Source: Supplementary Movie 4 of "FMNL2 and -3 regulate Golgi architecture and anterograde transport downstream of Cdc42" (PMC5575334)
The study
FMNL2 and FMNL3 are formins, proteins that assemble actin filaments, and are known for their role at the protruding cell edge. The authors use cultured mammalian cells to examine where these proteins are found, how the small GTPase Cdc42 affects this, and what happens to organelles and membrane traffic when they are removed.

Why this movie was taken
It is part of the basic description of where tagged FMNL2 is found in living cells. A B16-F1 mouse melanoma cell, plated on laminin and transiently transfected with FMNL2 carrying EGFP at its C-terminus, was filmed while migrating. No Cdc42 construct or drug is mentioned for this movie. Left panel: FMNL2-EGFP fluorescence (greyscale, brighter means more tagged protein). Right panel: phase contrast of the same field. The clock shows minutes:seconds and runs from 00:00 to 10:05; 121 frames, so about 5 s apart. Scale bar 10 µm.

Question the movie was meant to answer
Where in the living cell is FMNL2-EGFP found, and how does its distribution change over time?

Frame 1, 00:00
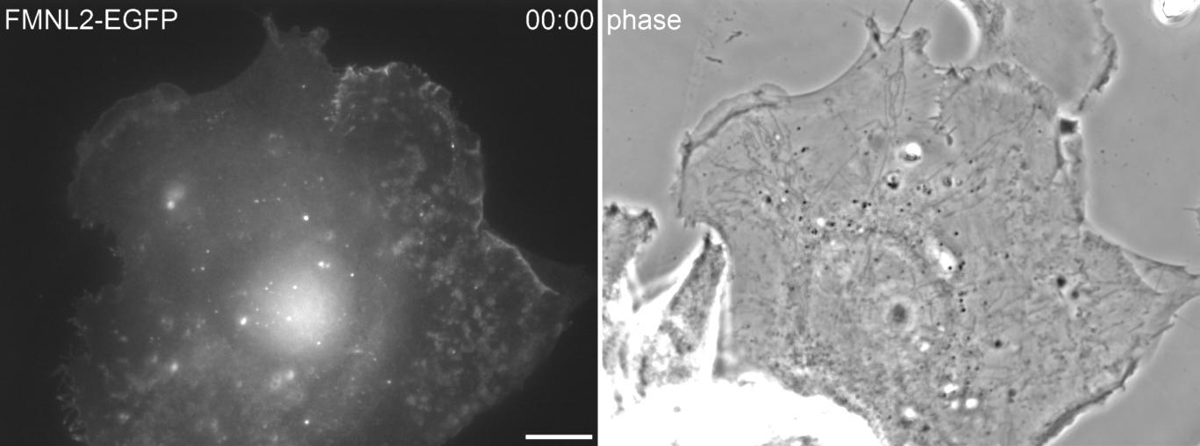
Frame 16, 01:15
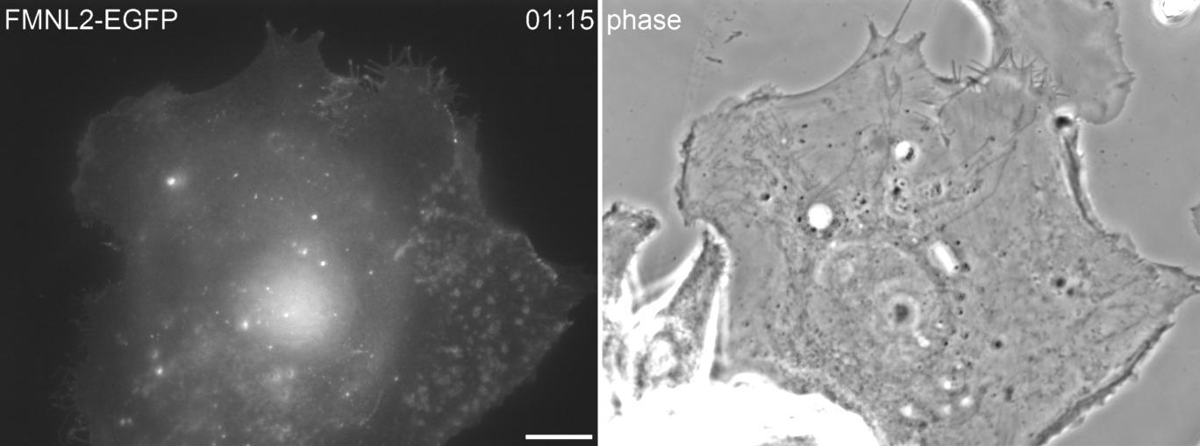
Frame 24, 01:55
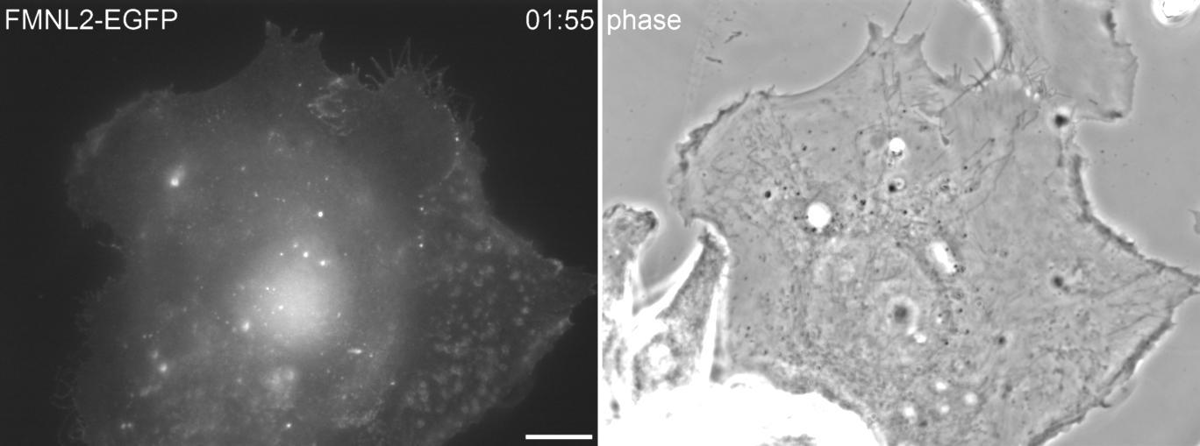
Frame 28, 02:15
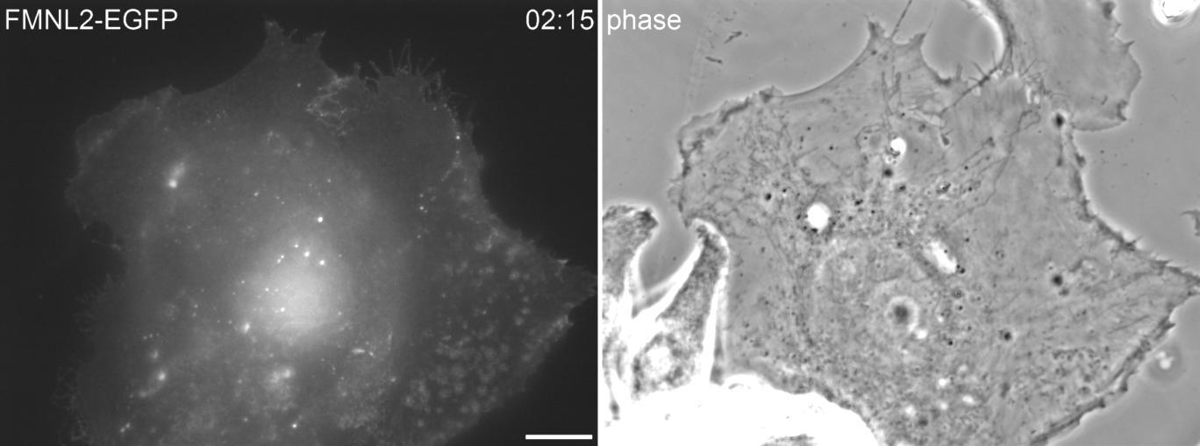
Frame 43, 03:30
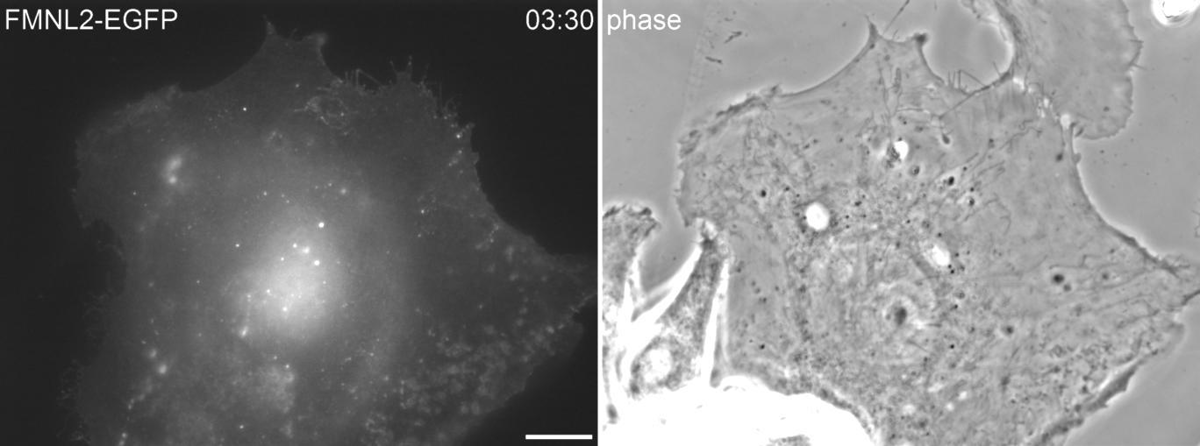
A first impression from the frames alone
Loss of the FMNL2 rim travels along the edge as a front together with folding. Seen: between about 01:10 and 01:50 the end of the bright rim moves roughly 10 µm toward the corner, about 0.25 µm/s, while the sheet folds segment by segment in phase. Established: ruffles sweep along edges when adhesion fails, and FMNL2 binds membrane through its N-terminus and is regulated by Cdc42. Inference: the ordered spread suggests that a mechanical or signalling state passes along the edge and releases the formin. A front moving along the edge is more specific than 'FMNL2 is at protruding edges'. A lifted edge also leaves focus, so the protein could still be there. The authors' active-Cdc42 movie, in which FMNL2 stays on folding ruffles, makes an active release step plausible.

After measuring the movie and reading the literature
A cell-edge formin rim fades as edge folds
In one crawling melanoma cell, once, a bright line of the actin-building protein FMNL2 disappeared progressively along the edge toward a corner while that edge bulged and folded; how much is real loss of protein and how much is the edge leaving focus cannot be settled from this movie.

What is missing comes first. Deciding whether FMNL2 is released needs a membrane marker and focus stacks; deciding why needs adhesion and Cdc42 reporters. None can be run here, and my own search for a travelling zone of blur did not find one. Everything below is one event in one cell.

FMNL2 begins as a sharp, beaded line along the right flank. The line vanishes from the concave middle toward the pointed corner, as the first reader saw. Its trailing end moves about 8.6 µm between frames 13 and 23, at 0.17 µm/s rather than 0.25. This is the later part of a longer event that starts on the upper flank near frame 5 and reaches the corner near frame 29. Bleaching and display changes are excluded by stable background and mean.

As the rim dims, the outline bulges outward by about 2 µm. The two changes agree within a few frames, with neither leading throughout. The dark phase fold follows rim loss by 15-40 s at all 10 positions from 3 to 7.5 µm, but precedes it at 10.5-11.5 µm, where that measurement is weak. The far end of the rim also advances toward the corner, so sliding or spreading contributes.

Focus is the main problem. On the upper flank the line becomes hazy and a sharp outline without a rim reappears. Blurring an early strip by four pixels reproduces most of the loss of light, and a wider light budget recovers at 5-8 µm, which speaks against loss there. It does not recover at 8-11 µm. By eye, sharp microspikes stand on the swept edge at frames 24-28 and no rim returns by frame 50, but the sharpness measure does not confirm them. I favour a moving bulge-and-fold with an undecided mixture of defocus and real loss; its mechanical cause is inferred.

Folding does not by itself expel FMNL2: left-lobe folds in this cell stay brighter than neighbouring edge in 7 of 7 sampled frames, thickness uncorrected. In the single active-Cdc42 cell, travelling ruffles carry FMNL2 and Cdc42 together, which neither proves nor excludes Cdc42-dependent release. Neither of the 2 other movies shows a loss front.

The nearest report is the source paper itself, which says FMNL2 becomes cytoplasmic spots as ruffles fold back. Only the lateral order and speed remain as new.

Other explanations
1. Focus/geometry only, FMNL2 still on the lifted edge (25-30%, overlaps with the main explanation). For: blur control, haze, recovery of box excess at 5-8 µm. Against: microspikes and no return of rim, by eye; 8-11 µm not recovered; no travelling blur found.
2. Active signal-driven release before mechanics (5%). For: rim loss precedes dark fold at 3-7.5 µm. Against: outline moves before or with rim loss at most positions outside 8-10 µm, and the fold precedes at 10.5-11.5 µm; no reporter. Left-lobe folds in the same cell stay FMNL2-bright (18.7-28.7 against 12.8-14.1 off the fold, F111-121, 7 of 7 sampled frames, probably one or two fold episodes, thickness uncorrected).
3. Rim sliding or spreading toward the corner (15%). For: both ends move the same way, local rise at 11-14 µm. Against: rim shrinks and is gone by F31.
4. Bleaching, drift, display scaling (<2%): stable background and mean.

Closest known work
Nearest opened: PMC5575334 (passages and supplement), FMNL2 leaving the edge as spots on ruffle folding. Same: protein, loss of the line with folding. Differs: Cdc42-L61 NIH 3T3 cell, no lateral order described. Left as new: only the lateral order and about 0.17 µm/s speed, in one event.
PMC5364437 (passages): FMNL2/3 in B16-F1 protrusion; time to collapse unchanged by knockdown; no rim-loss front found.
PMC12752515 (passages): Rap2 recruited during ruffle retraction; other protein, opposite sign.
PMC4432619, PMC5868805, PMC10046779 (passages): no matching description under the searched words.
PMC7407199 (passages): lateral spread of Rac-induced ruffling; not FMNL2.
PMC7380942 (abstract): propagating Rac/Rho waves at cell edges. PMC5730206 (abstract): IQGAP1 at retracting B16F10 edges.
Lateral ruffle movement on poor adhesion is established knowledge; the classical papers were not retrieved.

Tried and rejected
First perimeter kymograph of the active-Cdc42 movie (r=0.48) was spoiled by edge-detection failures and the drawn box; a restricted angular range gave r=0.72 in 1 cell, pixels not independent. Blur width did not isolate a travelling lift; it is dominated by fixed position and a wide halo. Light budget was indecisive and partly against loss: totals rise as outline advances, 5-8 µm excess recovers, blur itself lowers the band. Phase timing is unreliable beyond 8 µm and reverses sign at 10.5-11.5 µm. An earlier median lag of 6 frames over all positions is replaced by the 3-7.5 µm range. Left-lobe comparison is not thickness-corrected.

